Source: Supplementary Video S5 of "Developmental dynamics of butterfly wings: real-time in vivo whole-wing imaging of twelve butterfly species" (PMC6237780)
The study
The authors record whole wings of living butterfly pupae by time-lapse photography in nymphalid, lycaenid and pierid species, to follow changes in the wing tissue and its colouration and compare them between species.

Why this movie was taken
It covers the staff sergeant, Athyma selenophora (Limenitidinae), chosen because its ventral forewing carries several small pattern elements. Within 30 min of pupation the right forewing was lifted with forceps and the exposed surface covered with transparent plastic wrap. The wing followed is the ventral forewing; the hindwing was difficult to keep alive in this species. Single view, ordinary colour photography with a digital SLR camera; no dye, reporter or genetic change, so colours are those of the animal. The pupal cuticle is metallic gold and causes some reflections. Recording began within 1 h of pupation, one photograph per minute, at about 27 °C or ambient temperature; the real time per movie frame is not stated. No scale bar.

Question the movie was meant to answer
How do the size, shape, appearance and colour pattern of the pupal forewing change over time?

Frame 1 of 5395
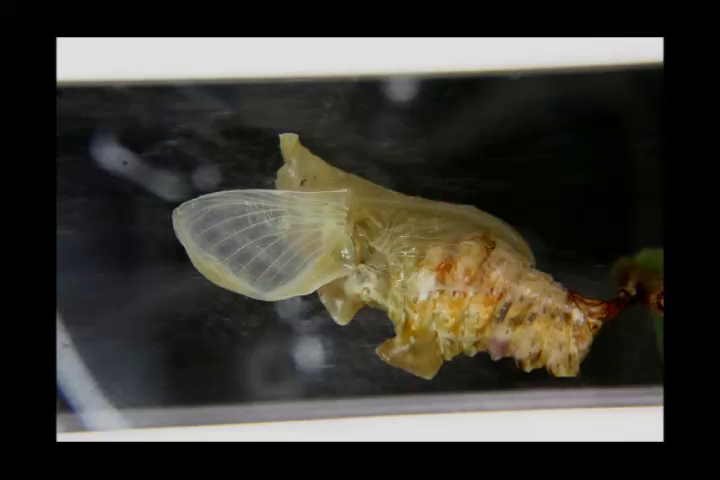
The pupal forewing is a flat sac of two epithelial monolayers, dorsal and ventral, enclosing haemolymph-filled spaces and air-filled tracheae. In butterflies generally, positional signals from eyespot and band organisers and from the margin assign fates to these cells during the late larval and early pupal stages. Scale precursors then divide, and each scale cell extends a flattened, chitinous projection that takes on pigment only late in pupal life. Normally the forewing lies against the body with its ventral face hidden. Here it has been lifted so that this face can be followed as the wing changes size and shape and builds its small pattern elements.

The wing is now at the start, soft and unpigmented: its blade is clear enough for the dark background to show through, and no colour pattern is visible, although prepattern signalling may already be under way. Tracheae fan out from the hinge toward the margin as pale lines, with finer tufts branching near the base, marking the routes of oxygen supply and future veins. A more opaque yellowish border surrounds the blade, probably peripheral tissue and cuticle, with some haemolymph. A second tracheal fan on the flank behind the hinge probably belongs to the exposed hindwing. The body cuticle is still pale and translucent, consistent with recent pupation and incomplete hardening.

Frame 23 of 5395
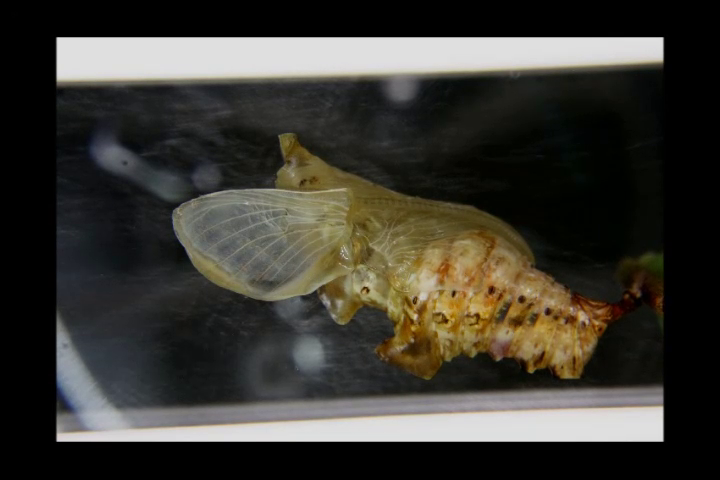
The pupal cuticle is tanning while the wing epithelium stays unpigmented. In insects generally, bursicon released around ecdysis promotes this process: laccase oxidises catecholamines to quinones, which cross-link cuticular proteins and darken them. Here the head and dorsal projections turn steadily browner, and small dark marks sharpen along the abdominal segments. Some are probably the rims of spiracles, where thicker cuticle tans early. The gradual, patterned spread argues against wound melanisation as the main cause.

The forewing keeps nearly the same outline but clears at its base: the cloudy yellow-green patch near the hinge thins, the inner part of the border becomes more translucent, and the tracheal trunks can be followed closer to their origin. Haemolymph is probably draining or redistributing as the two epithelia settle together, although changing transparency of the cuticle could contribute. The clearer tracheae therefore need not mean new tracheal growth. A finely segmented strip also emerges along the body beyond the hinge, probably an antenna in its sheath.

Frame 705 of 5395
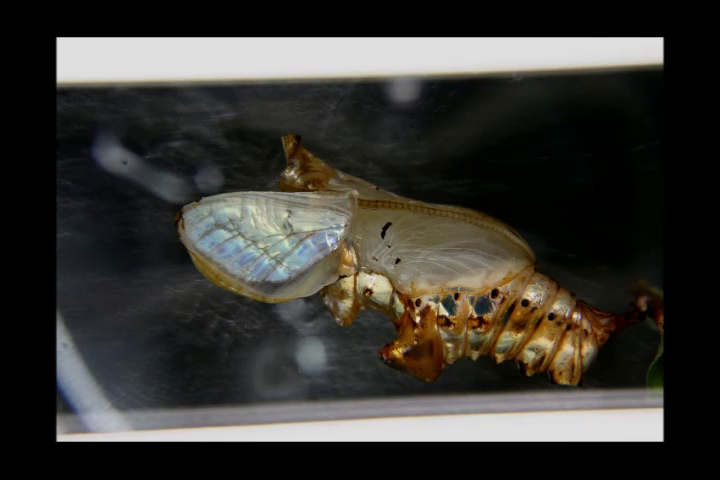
The pupa is probably building a layered reflector in its cuticle, which fits the gold of this species. In other nymphalids, the epidermis deposits endocuticle as stacked layers of differing refractive index after pupation, and interference among them gives the metallic sheen. Here the forewing turns from clear to vivid blue-violet within a short part of the interval, then slowly pales to silvery blue-green, while the thorax and abdomen become mirror-like. Added or more variably spaced layers could broaden the reflection. A thin gap opening between cuticle and epithelium is an alternative. This is not scale colour.

The sheen fills the blade but stops short of the margin, where peripheral tissue stays dull, and the once-pale veins now cross it as dark lines. Wing outline barely changes.

Tanning continues, sharpening the segmented antennal sheath. On the hindwing, irregular spots brown and then blacken, probably phenoloxidase-driven melanin at handling wounds. The abdomen probably contracts or shifts its fluid and fat body: its pale bulge, seen through the hindwing, sinks to a low band and uncovers more of the tracheal fan. The hindwing itself whitens only slightly.

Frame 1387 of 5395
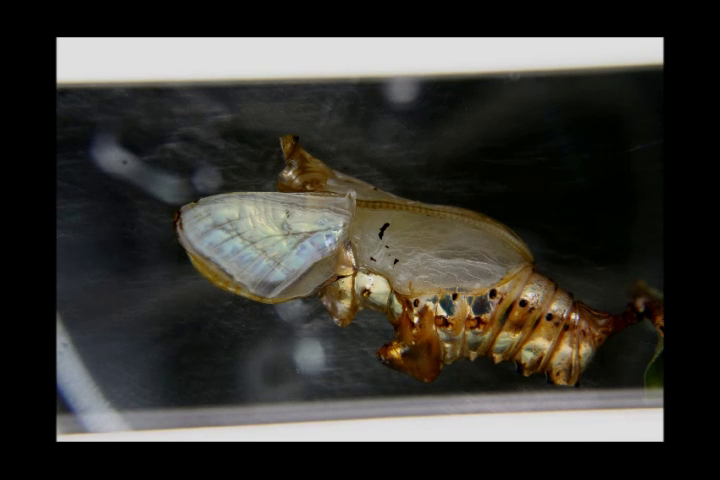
The forewing is probably beginning the peripheral adjustment that sets its adult outline. From near the middle of the interval, a pale, slightly scalloped edge separates from the dull border along the outer margin and, more clearly, along the inner (posterior) margin. It then moves inward by a few per cent of the blade's length, leaving a thin dark gap. In a lycaenid, the ventral epithelium withdraws like this from the bordering lacuna that runs along the wing edge (PMC8320941), and in another nymphalid the tissue outside that boundary degenerates (PMC3931798). This edge is probably the ventral epithelium, although the images cannot assign it to a layer. The outer cuticular sheath hardly changes, so the moving part is the tissue inside it.

The hindwing tracheae, at first smooth, gently curved fans, become wavy, most clearly nearest the abdomen, and those along the forewing's leading edge waver too. In that lycaenid, shrinking epithelia loosen the tracheae, which fits tubes longer than the tissue holding them. Continued tracheal growth, or failing tissue in this wounded hindwing, could also contribute. The cream band along its abdominal edge fades by about the middle of the interval, probably as the abdomen's contents move away.

The forewing's reflection only softens to a paler silver, so its reflector seems largely built. No pigment marks the future pattern elements yet, and body tanning has nearly plateaued.

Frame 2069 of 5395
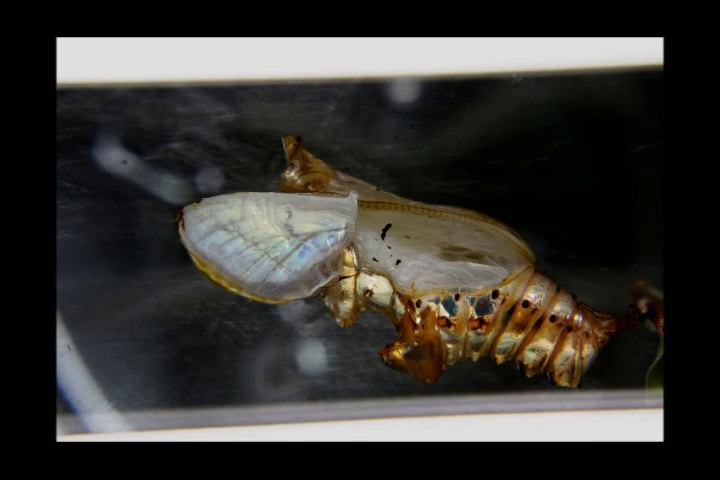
The forewing's two epithelia are probably completing their peripheral adjustment. The pale edge stays drawn in at first; then, about a third of the way through, it spreads back outward, fastest along the inner (posterior) margin. As it does so, a second edge pulls in from the sheath and opens a brief dark-brown gap. By about two-thirds of the interval the two edges have met close to the sheath, leaving a whitish line along the inner margin. In a lycaenid, the ventral epithelium re-expands while the dorsal one is still shrinking, until they coalesce along a whitish edge (PMC8320941). These two edges are therefore probably ventral and dorsal, respectively. Fine tracheae near the posterior corner waver and move outward with the tissue. The blade keeps its silvery reflection, becomes only slightly milkier, and shows no pattern element.

The hindwing is probably deteriorating locally. A brown smudge first shows around the middle of the interval, toward the wing's distal end beside the buckled tracheae, then darkens and spreads along the wing. Phenoloxidase, which oxidises phenols to melanin where insect tissue is damaged, would produce such a growing stain. Retraction of the pale epithelium, uncovering darker tissue, is an alternative. Normal scale pigment seems less likely, because the patch has soft, irregular edges and does not repeat between veins. The older black wound spots barely change.

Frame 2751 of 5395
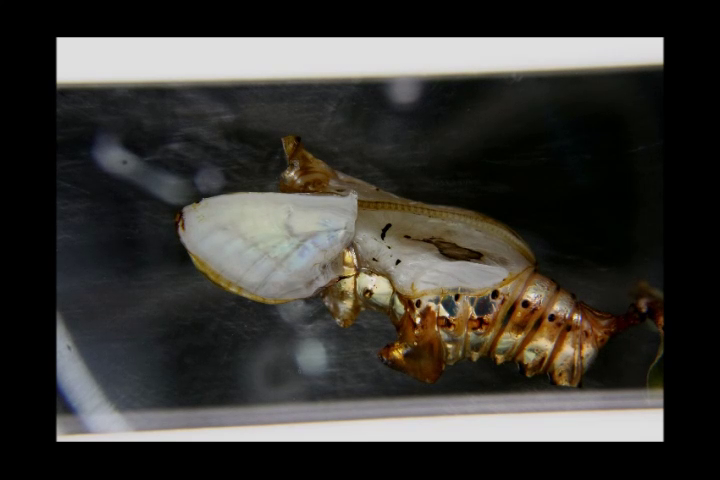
The forewing scales are probably growing and hardening, still without pigment. The blade gradually turns from silvery and iridescent to milky white, its veins fade, and the reflective colours survive mainly as faint patches in its posterior half. Chitinous scale ridges and air spaces scatter all wavelengths and would hide the veins like this. Separation of the epithelium from the cuticle could also weaken the reflection. The outline holds and no pattern element has appeared.

The hindwing lesion now looks more like a tear or a bounded patch of dead tissue than the spreading stain described before. Its soft smudge gains a sharp edge in the first half of the interval, then a dark, lobed rim around a paler brown centre, with a narrow extension toward the hinge; afterwards it changes little. Phenoloxidase is probably depositing melanin along the damaged edge, perhaps with haemocytes sealing it. The surrounding tissue whitens and hides most wavy tracheae, so it may still be partly alive or simply turning opaque as it dies.

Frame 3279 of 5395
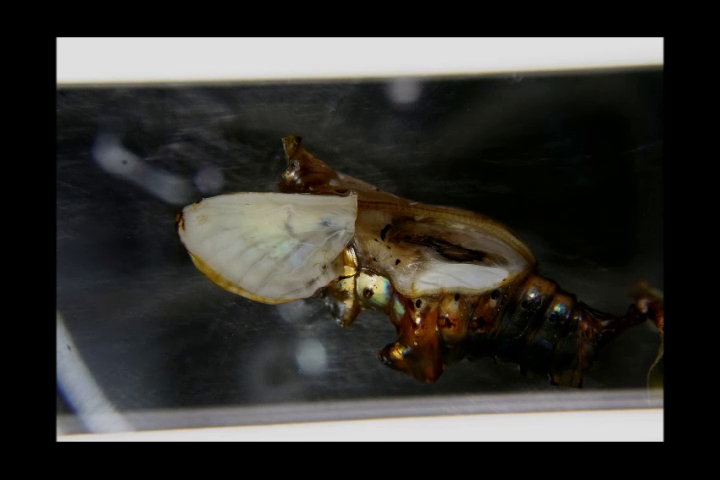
The pupa is losing its cuticular reflector, probably because moulting fluid is digesting the stacked endocuticle as the pharate adult matures. For most of the interval the abdomen stays gold. Then, late and quickly, its dorsal and hind parts show green and red patches before turning nearly black. Layers that change thickness or water content would shift reflected wavelength before reflection fails, whereas melanin alone would not. The dark tone is probably adult abdomen, or decaying tissue, seen through the cuticle. Gold persists on the thorax, now iridescent, so the loss appears to start toward the rear. Cuticle drying or the animal's death are alternatives.

The forewing turns creamier and its veins sharpen again, suggesting that part of its earlier milky veil lay in the cuticle rather than the scales. It has no clear pigment pattern yet. On the hindwing, browning spreads from the lesion toward the hinge, probably renewed melanisation or tissue breakdown, while a band along the abdominal edge remains white.

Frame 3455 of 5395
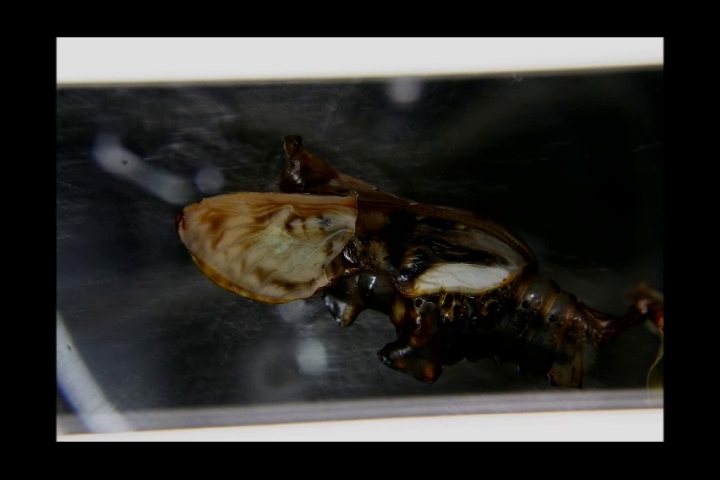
The forewing's scale cells are now making pigment, and the colour pattern appears for the first time. In nymphalids generally, ommochromes colour red to tan scales before melanin darkens brown and black ones, and falling ecdysteroid helps time this. Here a tan wash spreads over the creamy blade. Brown marks then emerge in the discal cell near the hinge, and soft brown patches follow between the veins distally and along the posterior edge, darkening fastest late in the interval. Pale gaps between them are probably scales that will stay white or pigment later. Such patterned browning argues for living scale cells rather than diffuse decay, which weakens the earlier idea that the animal had died.

The thorax loses its gold abruptly, early on, and only then darkens gradually to black. Reflector failure and darkening are therefore separate steps, moving from rear to front. Blackening across the hindwing and its base could be spreading melanisation or dark adult tissue showing through; the white abdominal-edge band persists.

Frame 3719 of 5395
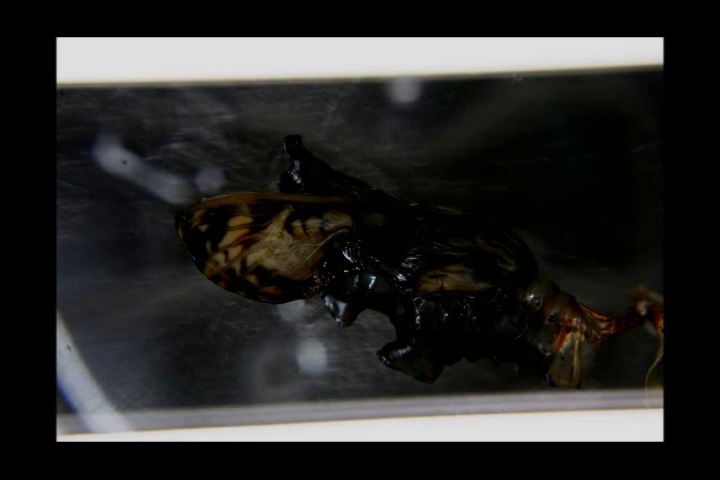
The forewing scale cells are depositing melanin in earnest, turning the faint pattern into bold contrast. In other nymphalids, tyrosine-derived dopa and dopamine are oxidised to melanin in each scale's cuticle, on a schedule set by scale fate. Here the soft brown patches between the veins, the discal-cell bars and a row of marginal spots deepen to near-black where they first appeared. Contrast rises fastest in the first half, then dark areas slowly widen. Patches staying cream between them are probably presumptive white elements, as the earlier note suggested. Their later tan cast could come from the dorsal layer pigmenting behind them, or from browning cuticle. The central blade remains pale with fine brown speckling, so its scales may be late or damaged.

The hindwing's white abdominal-edge band browns and shrinks around mid-interval, consistent with late pigmentation or spreading necrosis. The head projections blacken, while the hindmost abdominal segments become clearer, perhaps because the pharate adult's abdomen is withdrawing from its cuticle.

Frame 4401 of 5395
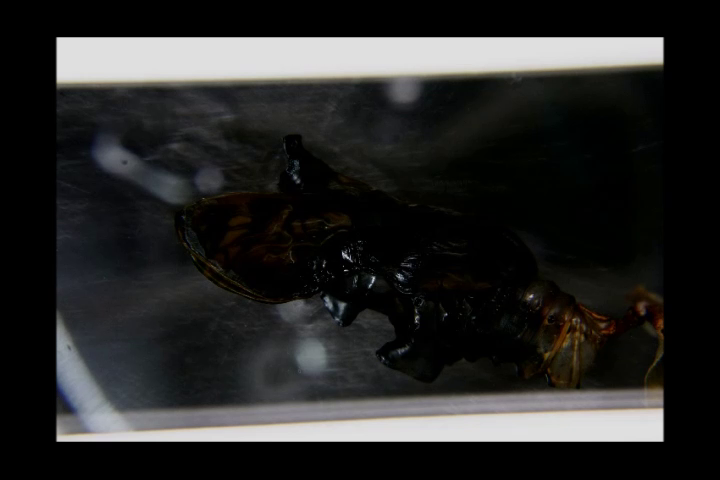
The forewing is probably failing rather than finishing its pattern: its tissue browns throughout, and the space around its margin then clears. Normal melanin deposition would follow scale fate and leave the presumptive white elements pale. Instead, these patches and the speckled central blade dim steadily through tan to dark brown while the surroundings keep their brightness, so contrast built earlier is lost. Leaked phenoloxidase products, decay or browning of the overlying cuticle could all do this; late pigmentation of the dorsal layer could contribute, but explains the overall loss less well.

Just after mid-interval, the black distal and posterior border turns translucent within about 45 movie frames. It uncovers a streaked, golden, barred rim and a grey gap just inside it, which both persist. The inner pattern elements stay where they were, so the blade is not shrinking as a whole. Dark fluid has probably withdrawn and gas entered beneath the cuticle, perhaps with the extreme wing edge pulling away. Water loss would do this, although moulting-fluid resorption in a living pharate adult remains possible. Late on, the central blade darkens fastest, leaving veins as thin, pale, bent lines.

The hindwing's last pale band nearly disappears, and the pupa shows no clear sign of emerging.

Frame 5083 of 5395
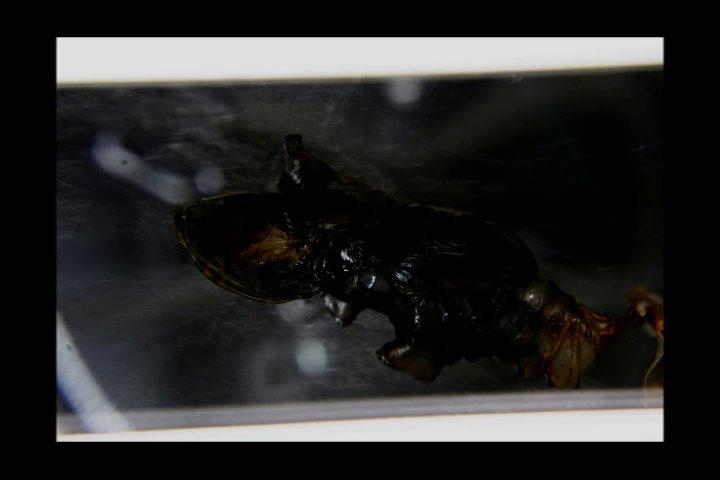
The forewing has probably broken down and is now beginning to dry out. Its last tan elements and pale bent veins sink into near-black through most of the interval, hiding the pattern, as expected if dark breakdown fluid or leaked melanin soaks the tissue. The grey gap just inside the distal rim also dims to about half, while the golden, barred rim outside it persists; fluid may have seeped back into part of the space.

Then, about two-thirds of the way through, a golden-tan, feathery patch appears in the central blade toward the hinge and fans distally. Air replacing liquid among the scales or under the cuticle would restore light scattering and reveal underlying pigment, and would spread like this. New pigment deposition is unlikely, because the patch brightens and crosses the earlier pattern; fungal growth is a weaker alternative.

The head projections turn from black to translucent brown, probably because tissue or fluid withdraws from them. Together with the hidden pattern, this suggests that the pupa is dead, with no emergence visible.

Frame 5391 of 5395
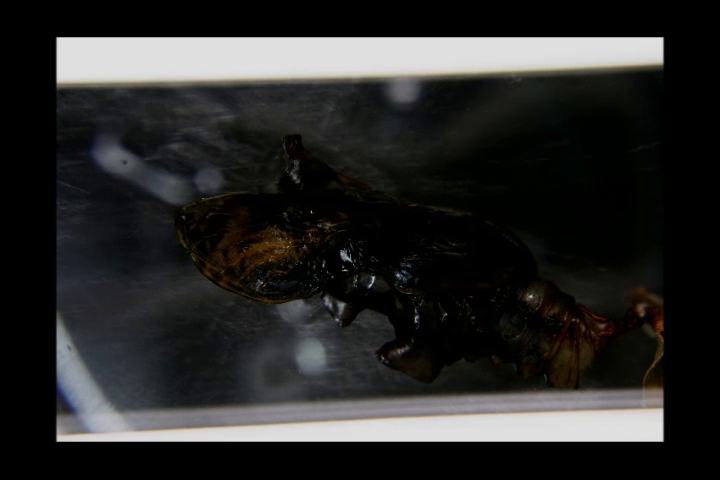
The forewing is probably still drying from the inside, so its surviving scale pattern shows again. The golden-tan patch spreads steadily from the central blade toward the tip and margin, fastest in the first half of the interval, while dark blotches re-emerge between tan areas and the barred distal rim brightens a little further. Air replacing fluid among the scales would restore scattering by their chitin and return contrast to the melanin beneath. Reappearing marks also argue against fungus or new pigment.

The posterior corner near the hinge stays black and wrinkled, probably because it is still wet or collapsed. The hindmost abdominal segments keep dulling and narrow slightly, consistent with desiccation.

Air also fills the space beneath the cuticle before normal emergence. In this study's recording of Junonia almana, both wings brighten within about sixty movie frames, and the abdominal segments spread apart, just before the field becomes empty. Here the brightening has already taken some five hundred frames without any such stretching, although the two recordings' frame intervals may differ. Slow drying of a dead pupa is therefore likelier, and the recording ends without emergence.

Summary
The pupal forewing is a two-layered epithelium supplied by tracheae and covered by cuticle, whose ventral scale cells later become pigmented. At frame 1 it was clear, with pale tracheae, and the body tanned from the earliest frames. Between frames 23 and 705 the forewing became blue-violet, then silvery, and the body turned metallic, probably as layered reflectors formed in the cuticle. Between about 1000 and 1850 the wing edge drew inward inside its sheath, then spread out again, probably the peripheral adjustment of the two epithelia. Through frame 2751 the blade turned milky, consistent with growing, unpigmented scales. Meanwhile, the hindwing's tracheae buckled (by 1387) and a dark lesion developed (by 2069). The abdomen lost its gold shortly before 3279 and the thorax soon after. Forewing pattern appeared between 3279 and 3455 and was bold by 3719. By 4401 the tissue had browned and its black border had cleared; by 5083 the pattern was mostly hidden, and part returned by 5391, probably through drying. No adult emerged; death is likely. Real time per movie frame is unknown.

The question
The movie answers partly. Without a scale bar, absolute size cannot be given. The outer sheath stays nearly constant, but the tissue inside it does not: one edge retracts along the outer and inner margins by a few per cent of the blade's length (about 1000–1550) and re-expands (1600–1850), while a second edge briefly pulls in and returns. In a lycaenid, the ventral and dorsal epithelia do this in turn before coalescing (PMC8320941). Later the dark border clears (4105–4150) without moving the inner pattern. Appearance runs from clear (1) to iridescent (705), silvery (1387), milky (2751) and creamy (3279). Colour pattern is clear: a tan wash, then brown discal marks and patches between veins (3455), darkening in place to near-black around cream elements (3719). These marks darken where they first appear and then widen slowly. The final adult pattern remains uncertain, because browning overtakes it and no adult emerges.

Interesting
First, the forewing's sheen shifts from blue-violet to silver after frame 23 and fades into milky white by 2751. Added cuticle layers could broaden the reflection; scales or separating cuticle could then mask it. Confidence is moderate that this is structural, low on mechanism. Reflectance spectra and electron microscopy of staged, peeled cuticle would test it.

Second, gold fails on the abdomen before the thorax (3279–3455), and the thorax darkens only afterwards. Moulting fluid may dissolve or swell the reflector before dark adult tissue shows through; dehydration or illness could mimic this. Confidence is high for the order here, low for the cause. Undisturbed pupae could be filmed, and rehydrating detached cuticle would test water's role.

Third, the two edges move out of step during peripheral adjustment, so the wing's layers seem to resize separately before matching. Confidence is high for the movement, moderate that the first edge is ventral. Labelling each epithelium separately would test it. The forewing completed this and became patterned beside a spreading hindwing lesion, suggesting that wing tissues can mature or fail independently, although its speckled central blade at 3719 may be damage.

